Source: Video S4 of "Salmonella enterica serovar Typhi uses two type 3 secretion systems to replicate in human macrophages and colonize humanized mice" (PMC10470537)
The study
The authors delete parts of the two type 3 secretion systems (T3SS-1 and T3SS-2) of S. Typhi strain Ty2, infect human macrophages, and test what each system does during life inside the cell.

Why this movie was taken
It is one of a set of live recordings of primary human blood monocyte-derived macrophages (hMDMs); a matching movie shows wild-type bacteria. Here the bacteria are ΔinvA ΔssaV, lacking the export gates of both systems. Opsonised bacteria were added for 30 min, then gentamicin was used to kill those outside cells. Grey is phase contrast of the adherent macrophages. Bacteria carry pFCcGi: mCherry (red) is made constitutively; GFP (green) was induced with arabinose before infection and is diluted as bacteria divide. Single panel, Incucyte, 20x. The clock gives hours post-inoculation, 02:00 to 31:00, over 30 frames (about 1 h apart). Scale bar 200 µm; field 0.36 x 0.33 mm.

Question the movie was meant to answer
Do these mutant bacteria multiply inside primary human macrophages, judged from the red area and the green signal over time?

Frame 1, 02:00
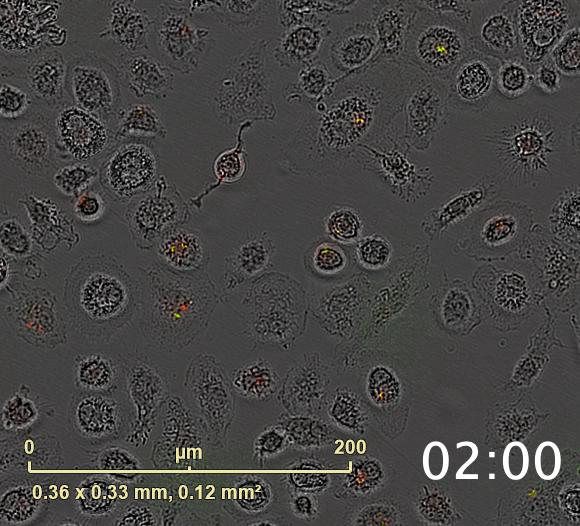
Primary human macrophages have taken up opsonised S. Typhi, probably largely through Fc or complement receptors, so the bacteria did not need T3SS-1 to get in. Each bacterium should now sit in a phagosome that acidifies and fuses with lysosomes. In other work, chiefly with S. Typhimurium, T3SS-2 effectors passed across the vacuole membrane reshape that compartment into one that permits growth. Without InvA and SsaV neither system can export effectors, so the movie asks whether the bacteria can multiply regardless. Growth should enlarge the mCherry area within a cell while each division roughly halves the GFP per bacterium; persistence without division should keep both, apart from GFP decay, and killing should eventually remove mCherry too.

At 2 h the infection is early and uneven. Perhaps a third of the macrophages hold small mCherry clusters among their granules, and many show none. Several clusters still carry strong GFP along with mCherry, as expected of bacteria that have divided little since induction. Others are mainly mCherry, which this soon could reflect uneven induction or acid-dimmed GFP as well as division. The hosts, spread flat, rounded or spiky with protrusions, look mostly intact and adherent, and no cell is packed with bacteria.

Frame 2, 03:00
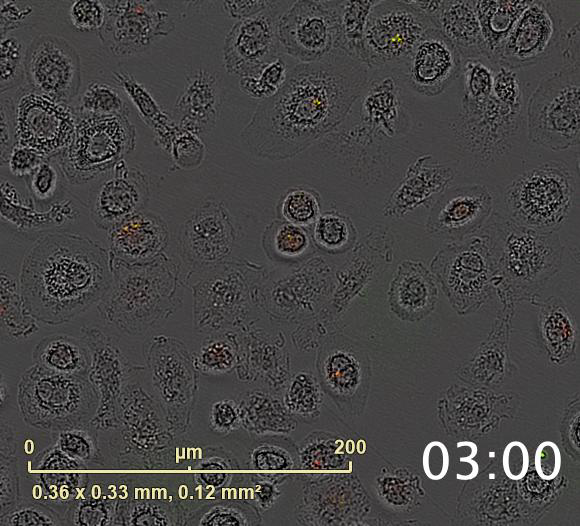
The bacteria show no sign of growing within their hosts over this hour, and some macrophages lose signal outright. The field has shifted, but among the hosts present in both frames the bright mCherry area still falls by almost half, and GFP falls with it. The largest loss is in a flat, spread macrophage that held a bright cluster with both GFP and mCherry; only a faint mCherry haze remains there. Division would dilute GFP but not remove mCherry, so rapid killing and digestion is a fair reading, though a compact cluster leaving the focal plane could look the same. In a rounded host that was distinctly mCherry-positive, the signal is also hardly visible now.

Elsewhere the clusters hold. Two spread hosts keep compact groups with strong GFP and mCherry, consistent with little or no division. A granular, rounded host keeps most of its mCherry while GFP weakens, which acid quenching, protein turnover or focus could produce as well as division.

Most macrophages remain intact and motile. A bipolar cell, which carried a faint mCherry tint at 2 h, has lost its long processes; in its place is a pale, round, swollen-looking body with little mCherry. It may be a dying host that has lost its dense contents, although ordinary rounding in another focal plane is possible.

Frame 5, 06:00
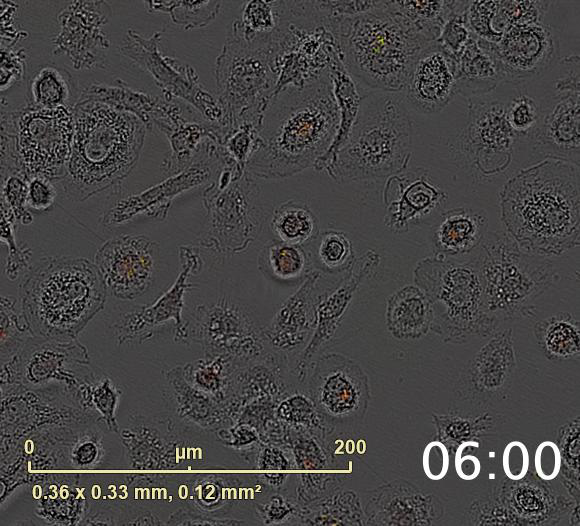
The bacteria persist inside their macrophages without clear net growth over these three hours. In the rounded host with a broad, thin skirt, the compact mCherry cluster shifts to the other side of the cell body but stays about the same size. Vacuoles carried by microtubule motors, or the cell body turning, could do that. One spread host still holds bacteria with strong GFP, so these have probably divided little. In the large spread host beside it, the cluster has moved from GFP-rich toward mCherry-dominant with at most a slight gain in area. A division or two is possible, but GFP loss without growth fits as well. In other work Salmonella often lags for several hours after uptake, so 6 h is too early for a verdict.

The hosts still look healthy. A faintly mCherry-positive macrophage, flat at 3 h, has contracted into a polarised, tailed shape, and several neighbours have elongated into spindles, so carrying these bacteria does not prevent cytoskeletal remodelling.

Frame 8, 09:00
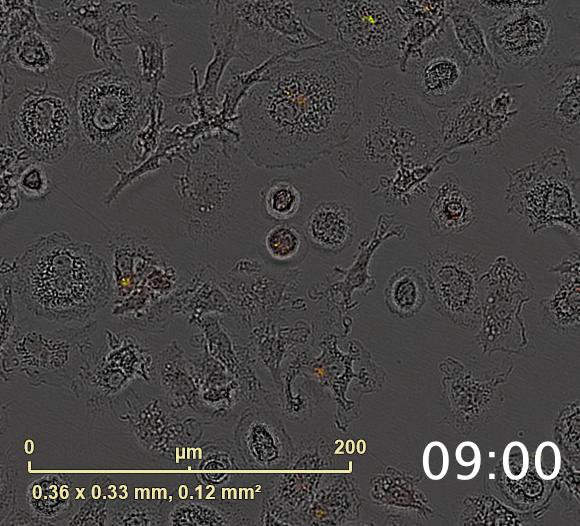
The bacteria still appear to persist without multiplying, while their hosts remodel freely around them. The skirted host flattens by 7 h, polarises at 8 h and is branched by 9 h, yet its bacterial cluster stays compact. GFP there is stronger relative to mCherry at 9 h than at 7 h, roughly doubling as a ratio. Division cannot restore GFP, so vacuole pH or focus probably shifts this ratio, and small GFP losses are weak evidence of growth. The upper spread host keeps its compact, GFP-bright bacteria, consistent with little division.

In the large spread host, mCherry spreads into dimmer, scattered spots but its total is about what it was at 6 h, and GFP remains detectable. The bacteria have therefore probably been dispersed as the cell flattened rather than killed, and the ratio gives no support for a division or two.

The one apparent gain comes from host movement: a second mCherry-positive macrophage arrives beside an infected neighbour by 8 h, and by 9 h the two abut or overlap, pooling their bacteria into a larger patch.

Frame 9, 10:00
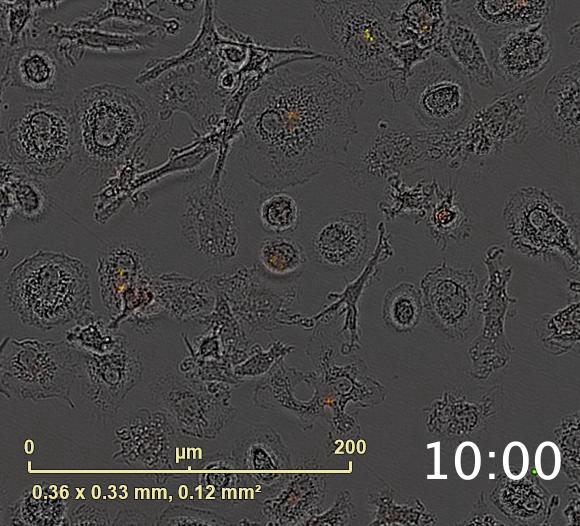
The bacteria remain in small, compact groups, so there is still no clear net growth at 10 h. In the branched macrophage the cluster keeps its size and mixed GFP and mCherry while a broad flap of cytoplasm spreads on one side; whether this is a second lobe of the same cell or an abutting neighbour is unclear, and no bacteria are seen entering it. The upper spread host keeps its GFP-bright bacteria, consistent with little or no division.

The abutting pair confirms that the earlier larger patch was pooled: the hosts now look more distinct, one with GFP-positive spots and the other contracted around mainly mCherry bacteria. In the large spread host, the cluster has gathered beside the nucleus with the same total mCherry, and GFP is still detectable. Dynein-driven vacuole transport could do this.

A small contracted macrophage shows brighter mCherry than an hour ago, but no more than it had at 6 h, so compaction or focus explains this better than growth. In contrast, the upper of two rounded hosts has dimmed further, compatible with killing or defocus, though a weak mCherry signal above that of an uninfected neighbour persists.

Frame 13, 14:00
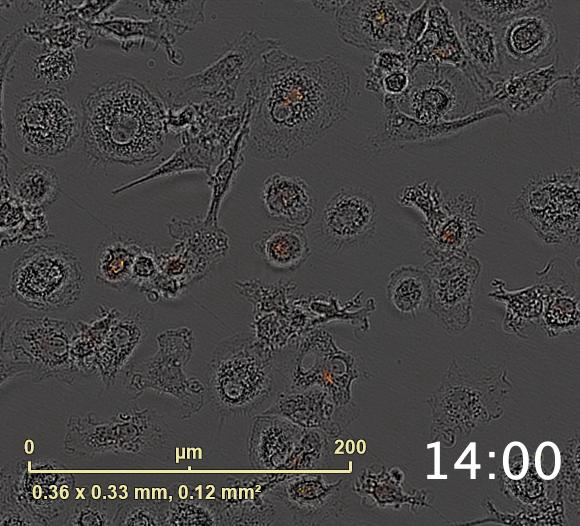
The bacteria lose GFP across the field between 10 and 14 h without a matching gain in mCherry, so dilution by division is not the obvious cause. The upper spread host shows this best: its bacteria had kept strong GFP for eight hours, yet by 14 h GFP drops relative to mCherry while mCherry itself falls by more than a third. Breakdown of the bacteria, protein turnover or acid quenching fits better than growth. The lower rounded host likewise loses about half its GFP relative to mCherry as mCherry slips slightly. In the large spread host, the patch beside the nucleus becomes brighter and mCherry-dominant, but its total mCherry is less than a tenth higher than at 10 h, so vacuole clustering is enough to explain it.

The upper rounded host stays dimly mCherry-positive, a little clearer at 14 h, so its bacteria were not fully cleared at 10 h.

The branched macrophage flattens by 12 h as its cluster splits in two around one visible nucleus, then contracts and regathers the bacteria beside its nucleus with little net gain.

The small contracted host rounds at 12 h, then extends against a neighbour, so its rounding was reversible rather than death.

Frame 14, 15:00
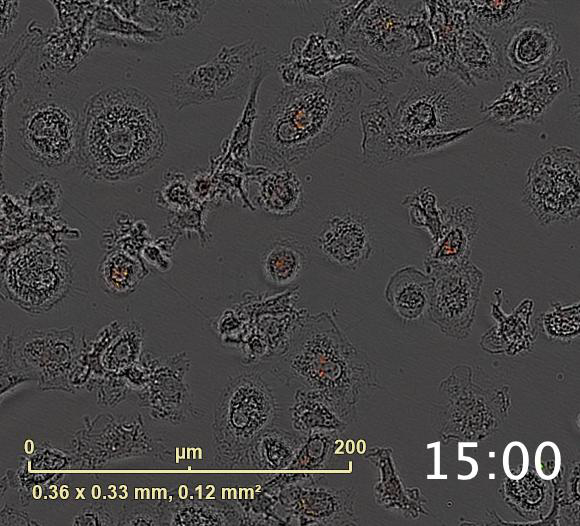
The bacteria show no growth over this hour, and redistribution within their hosts explains most of the change. The formerly branched macrophage spreads again, pushing out a broad, thin lamella, probably by actin-driven protrusion. Its compact cluster separates into smaller mCherry-dominant groups around the nucleus, repeating the split seen at 12 h. The bacteria-containing vacuoles are probably drawn apart as the cell flattens; the total mCherry shows no gain, and the weaker GFP could reflect focus or pH.

The large spread host narrows into an oval and keeps a patch of similar size beside its nucleus, with slightly less total mCherry than at 14 h. The upper spread host goes on losing GFP and its mCherry does not recover, consistent with bacterial breakdown or turnover. The lower rounded host still shows a little GFP overlapping mCherry. The small contracted host looks more strongly mCherry-positive and remains the best candidate for limited growth, although compaction could produce this. The infected macrophages mostly stay adherent and motile, with no obvious lysis.

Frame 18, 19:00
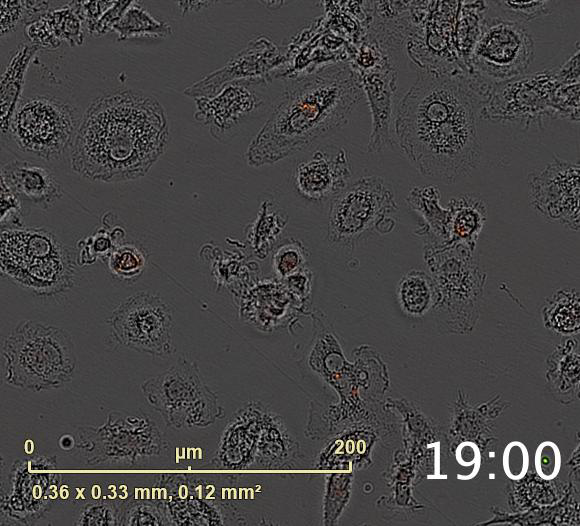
The bacteria persist rather than expand: by 19 h their clusters are still small, even as their hosts change shape several times. The formerly branched macrophage withdraws its lamella by 17 h, then polarises with its nucleus toward one end. Its bacteria stay in two compact mCherry groups that separate and realign without enlarging, so vacuole positioning explains this better than growth. The large spread host has become a long spindle, its patch still beside the nucleus and about the same size. The small host considered the best growth candidate elongates at 17 h and rounds again by 19 h with no sustained gain, which weakens that case.

The upper spread host loses nearly all remaining GFP by 16 h with no gain in mCherry, then leaves the field after 17 h. Bacteria that were the brightest in GFP at the start therefore lost it without multiplying, so a low GFP signal cannot by itself be read as division here.

Two rounded macrophages deserve watching, because their mCherry turns more diffuse and GFP fades after 17 h, one host also shrinking. Bacterial breakdown or host stress could do this, but so could defocus in a taller cell. Faint mCherry in the clumped neighbour probably came from a ragged, infected macrophage that had joined it by 18 h, rather than from new growth.

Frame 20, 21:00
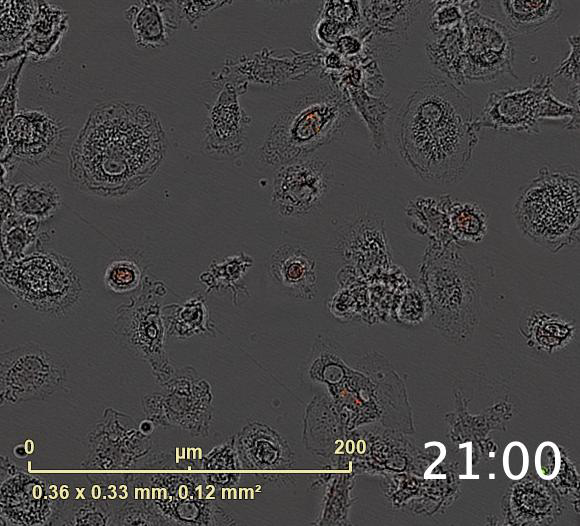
The bacteria still show no clear expansion at 21 h; their hosts move and reposition them instead. The formerly branched macrophage pushes out a thin lamella by 20 h and has broad ones on both sides by 21 h, probably through renewed actin protrusion. Its two small mCherry groups draw closer together beside the nucleus without enlarging. The spindle-shaped host shortens to an oval, and its bacteria rearrange over or around the nucleus with similar total area.

A third rounded host, the upper of the original pair, changes most. Still faintly mCherry-positive at 19 h, it condenses by 20 h into a small dark body with almost no mCherry, and by 21 h a wider granular cell lies there with only a trace. Its bacteria may have been cleared, but focus could hide the last of them; whether the host re-spread or a neighbour engulfed it is not shown.

The two brighter rounded macrophages keep their mCherry, which argues against rapid clearance in them. One, now apart from the clump, has a thin skirt around its dense core, more like re-spreading than death, though stress is possible.

The clump shows mCherry streaks at 20 h but almost none at 21 h, after shifting and gaining a neighbour; cells piling up could hide bacteria, so this is not evidence of killing.

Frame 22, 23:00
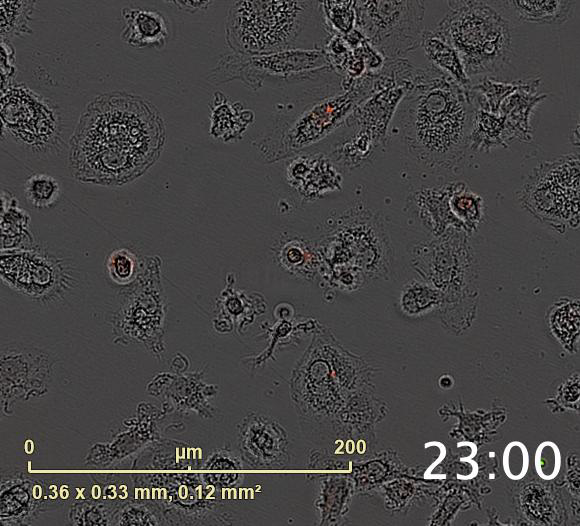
The bacteria diverge between hosts by 23 h, with loss in one and at most a small gain in another. The formerly branched macrophage draws its two mCherry groups together beside the nucleus by 22 h, then flattens by 23 h around one small spot with less than half its 21 h mCherry. Vacuole clustering explains the merging; bacterial breakdown would explain the loss, though overlap or focus could also reduce the signal. The oval host lengthens again as its mCherry gathers beside the nucleus and rises by about a quarter in two hours. Limited division could do this, but so could vacuoles coming into focus.

The upper host of the original rounded pair now shows no convincing mCherry in the granular cell at its position, supporting clearance there.

The two mCherry-positive rounded macrophages look less healthy than re-spreading would predict. Their cores stay small and dense while mCherry shifts outward, forming a rim in one and a patch beside the core, facing the clump, in the other. Dying hosts could displace bacteria this way, but neither visibly lyses, and transfer to a neighbour is not shown.

Part of the clump re-spreads by 23 h with little mCherry, so piling up is unlikely to have hidden a large bacterial population.

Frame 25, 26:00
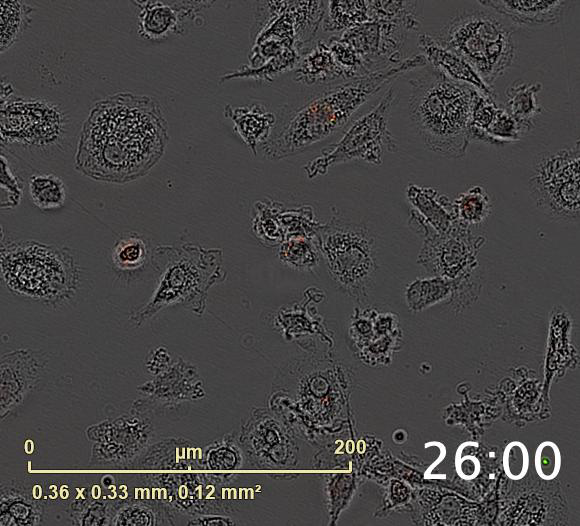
The bacteria remain visible to 26 h, but their hosts no longer hold equal shares. In the spindle-shaped macrophage the compact mCherry patch loosens into scattered spots around the nucleus as the cell draws out a long process. The footprint widens by about a quarter while total mCherry rises only by about a tenth, so vacuole dispersal explains most of this change, with slow division in this one host not excluded. The formerly branched host keeps one small group beside its nucleus, briefly strung out at 25 h, while a motile neighbour comes up against it. The group does not regain what the host lost by 23 h, which favours real loss over a passing change of focus.

The two rounded macrophages now diverge. One stays compact and mCherry-positive without lysing. Around the other's dense core a wider granular body appears by 25 h, with mCherry scattered in it at 26 h. Re-spreading is simplest, weakening my suggestion that it was dying, but engulfment by a neighbour (efferocytosis) could look similar.

The clump again shows faint mCherry from 24 h, so it had hidden a few bacteria, but not many.

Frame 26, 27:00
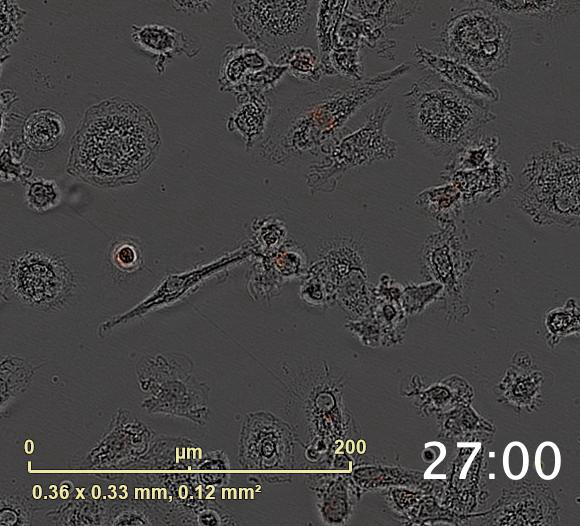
The bacteria still do not expand at 27 h, and the hosts' movements account for most of the change. The formerly branched macrophage narrows and leaves fine threads on one side, probably retraction fibres still anchored after its edge withdrew. Its few mCherry spots stay beside the nucleus, so contraction alone did not visibly multiply them. The spindle-shaped host's scattered spots draw together again with no larger total signal, which supports reversible vacuole dispersal.

The isolated rounded macrophage shrinks further into a small, dense, mCherry-positive core with a bright rim. After hours of compaction it could be dying, but a tall, loosely attached living cell would look the same; no lysis is visible, and fluorescence cannot show whether its bacteria live. In the clump, the other rounded host keeps its mCherry beside a dense core, leaving re-spreading and efferocytosis unresolved.

Elsewhere, an infected macrophage flattens against its neighbours while keeping a small patch, and an uninfected-looking one stretches into a long bipolar cell that reaches the clump.

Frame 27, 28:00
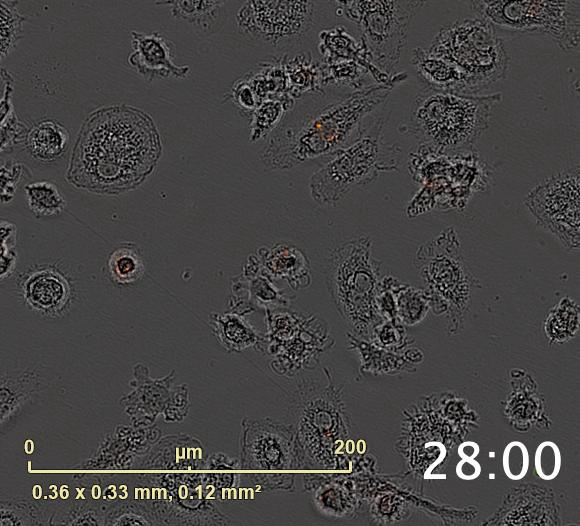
The bacteria still persist without net growth at 28 h, and the clearest evidence comes from the spindle-shaped macrophage. As it shortens and broadens, its bacteria resolve into a few bright spots near the nucleus, at least one retaining some GFP with mCherry. Residual GFP this late suggests a fraction that has divided little, while the brightening is better explained by vacuole clustering or focus than by new bacteria. The formerly branched host widens slightly around an unchanged small mCherry group.

The clump loosens quickly. The long bipolar cell is gone from its earlier position, probably having retracted into one of the compact cells nearby, and a spiky, faintly mCherry-positive group now lies below; whether it brought bacteria out of the clump cannot be traced. The core with clear mCherry remains dense inside a granular body, so efferocytosis stays possible.

The isolated rounded host shows mCherry mostly over its dense core, within a pale surround. It has not visibly lysed or released bacteria, but its viability remains doubtful.

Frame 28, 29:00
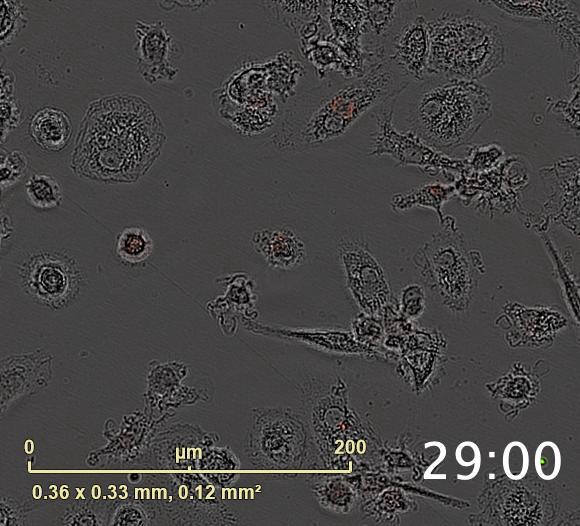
The bacteria still show no net growth at 29 h; one host loses signal while others migrate. The clump that loosened at 28 h has largely dispersed. A spiky, faintly mCherry-positive group has left its place, and a long, tapered macrophage now joins the neighbouring cluster, its thin tail pointing back toward the old clump. Faint mCherry within that cluster suggests infected hosts crawled in and brought bacteria with them, though hourly frames cannot prove identity.

The isolated rounded host remains dense and unlysed, but its mCherry falls by about half within the hour and the signal around its rim largely goes. Other hosts do not dim as much, so this is local; bacterial breakdown is possible, and so is a change in the cell's height that brings the signal in from the rim.

The granular body with the dense mCherry core is now a compact, separate unit, so core and body behave as one cell; re-spreading and efferocytosis both still fit.

In the spindle-shaped macrophage, mCherry loosens over the nucleus and the GFP seen at 28 h is no longer evident. Focus or vacuole pH probably explains so quick a loss better than division, since mCherry does not increase. The formerly branched host keeps its small group.

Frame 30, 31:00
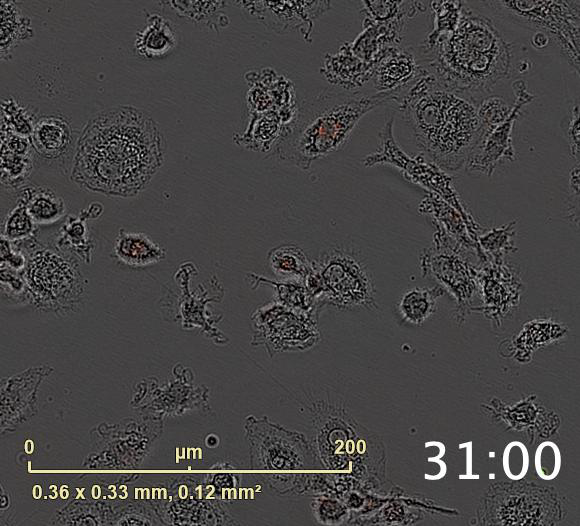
The bacteria end the movie in small, mostly dwindled groups, with no host filling up. The spindle-shaped macrophage is the exception: its mCherry regathers into spots beside the nucleus at roughly one and a half times its average over the first ten hours, with GFP about half as strong relative to mCherry as at 2 h. That allows at most about one net doubling, and dispersal in a flatter cell could account for part of it. In the other tracked hosts GFP is largely gone as mCherry has fallen, so turnover, quenching or killing explains them better than growth.

The isolated rounded host enlarges to an oval at 30 h and polarises to a point by 31 h, with mCherry spread through its body at less than half its 2 h level. Its compaction was therefore probably reversible. The other mCherry-positive rounded host becomes compact at 30 h and then touches arriving neighbours, as the tapered cell's cluster contracts and its cells move across.

The formerly branched host shows no mCherry from 30 h, but the scale label covers that spot, so final clearance cannot be inferred.

These results fit persistence with gradual loss rather than productive multiplication; tying that to the lost secretion systems needs the wild-type movie.

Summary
Primary macrophages take up opsonised S. Typhi, probably through Fc or complement receptors, so entry does not need T3SS-1. In other work, chiefly with S. Typhimurium, T3SS-2 effectors turn the phagosome into a growth-permitting vacuole; without InvA and SsaV, these bacteria can export effectors through neither system.

At 2 h, perhaps a third of the hosts hold small mCherry clusters, several still rich in GFP. Bright mCherry area drops by almost half by 3 h, one host losing its whole cluster, then holds roughly level to 15 h; a larger patch at 9 h came from two infected hosts meeting. GFP fades between 10 and 17 h without a field-wide mCherry gain. From 15 to 31 h hosts repeatedly spread, polarise and contract, probably scattering and regathering bacteria-containing vacuoles, and field mCherry declines to about a fifth of its 2 h area, partly because some hosts leave. One spindle-shaped host gains modestly. The followed infected macrophages mostly stay adherent, with no obvious lysis, although one condenses at 20 h.

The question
The movie answers largely no: the bacteria show no productive multiplication. No followed host fills, and most lose mCherry: between 2 and 31 h the isolated rounded host falls by more than half, and the branched host falls by more than half between 21 and 23 h. The spindle-shaped host rises about 1.6-fold, compatible with at most about one net doubling. In the wild-type movie one comparable macrophage gains about fivefold in mCherry over the same hours, so such growth would have been seen. GFP cannot settle the matter: relative to mCherry it falls about as far in the mutant hosts as in that wild-type host, yet in the host brightest in GFP it disappears while mCherry halves. Turnover, acid quenching or killing therefore contribute. Persistence with gradual loss fits best; division balanced by killing is not excluded. The contrast supports a need for the secretion systems, but one field of each strain, with different starting loads and host densities, cannot prove it or separate the two systems.

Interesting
First, GFP roughly doubles relative to mCherry between 7 and 9 h in one host, and some GFP is visible at 28 h but not 29 h in another. Division cannot raise GFP. S. Typhimurium acidifies its own cytoplasm in macrophage vacuoles, without needing the T3SS-2 gene ssaC (PMC4397060), so pH may alter this reporter even in the mutant, though focus could too (low confidence). A pH-insensitive fluorophore, bafilomycin and confocal stacks would test this.

Second, bacterial groups split and regather as hosts flatten and contract (12–15 h and 26–28 h). The redistribution is clear; control by dynein, kinesin and cell shape is a guess. LAMP1 imaging with motor inhibitors, or cells confined on micropatterns, could separate transport from shape.

Third, hosts differ in fate. One rounded host shrinks to a dense core by 27 h, then enlarges and polarises by 31 h, so rounding is a poor death marker here; another condenses at 20 h as its mCherry disappears. Hourly tracking leaves identity slightly uncertain. Faster imaging with a membrane-integrity dye and a caspase reporter, including uninfected hosts, would test whether infection or clearance causes either change.

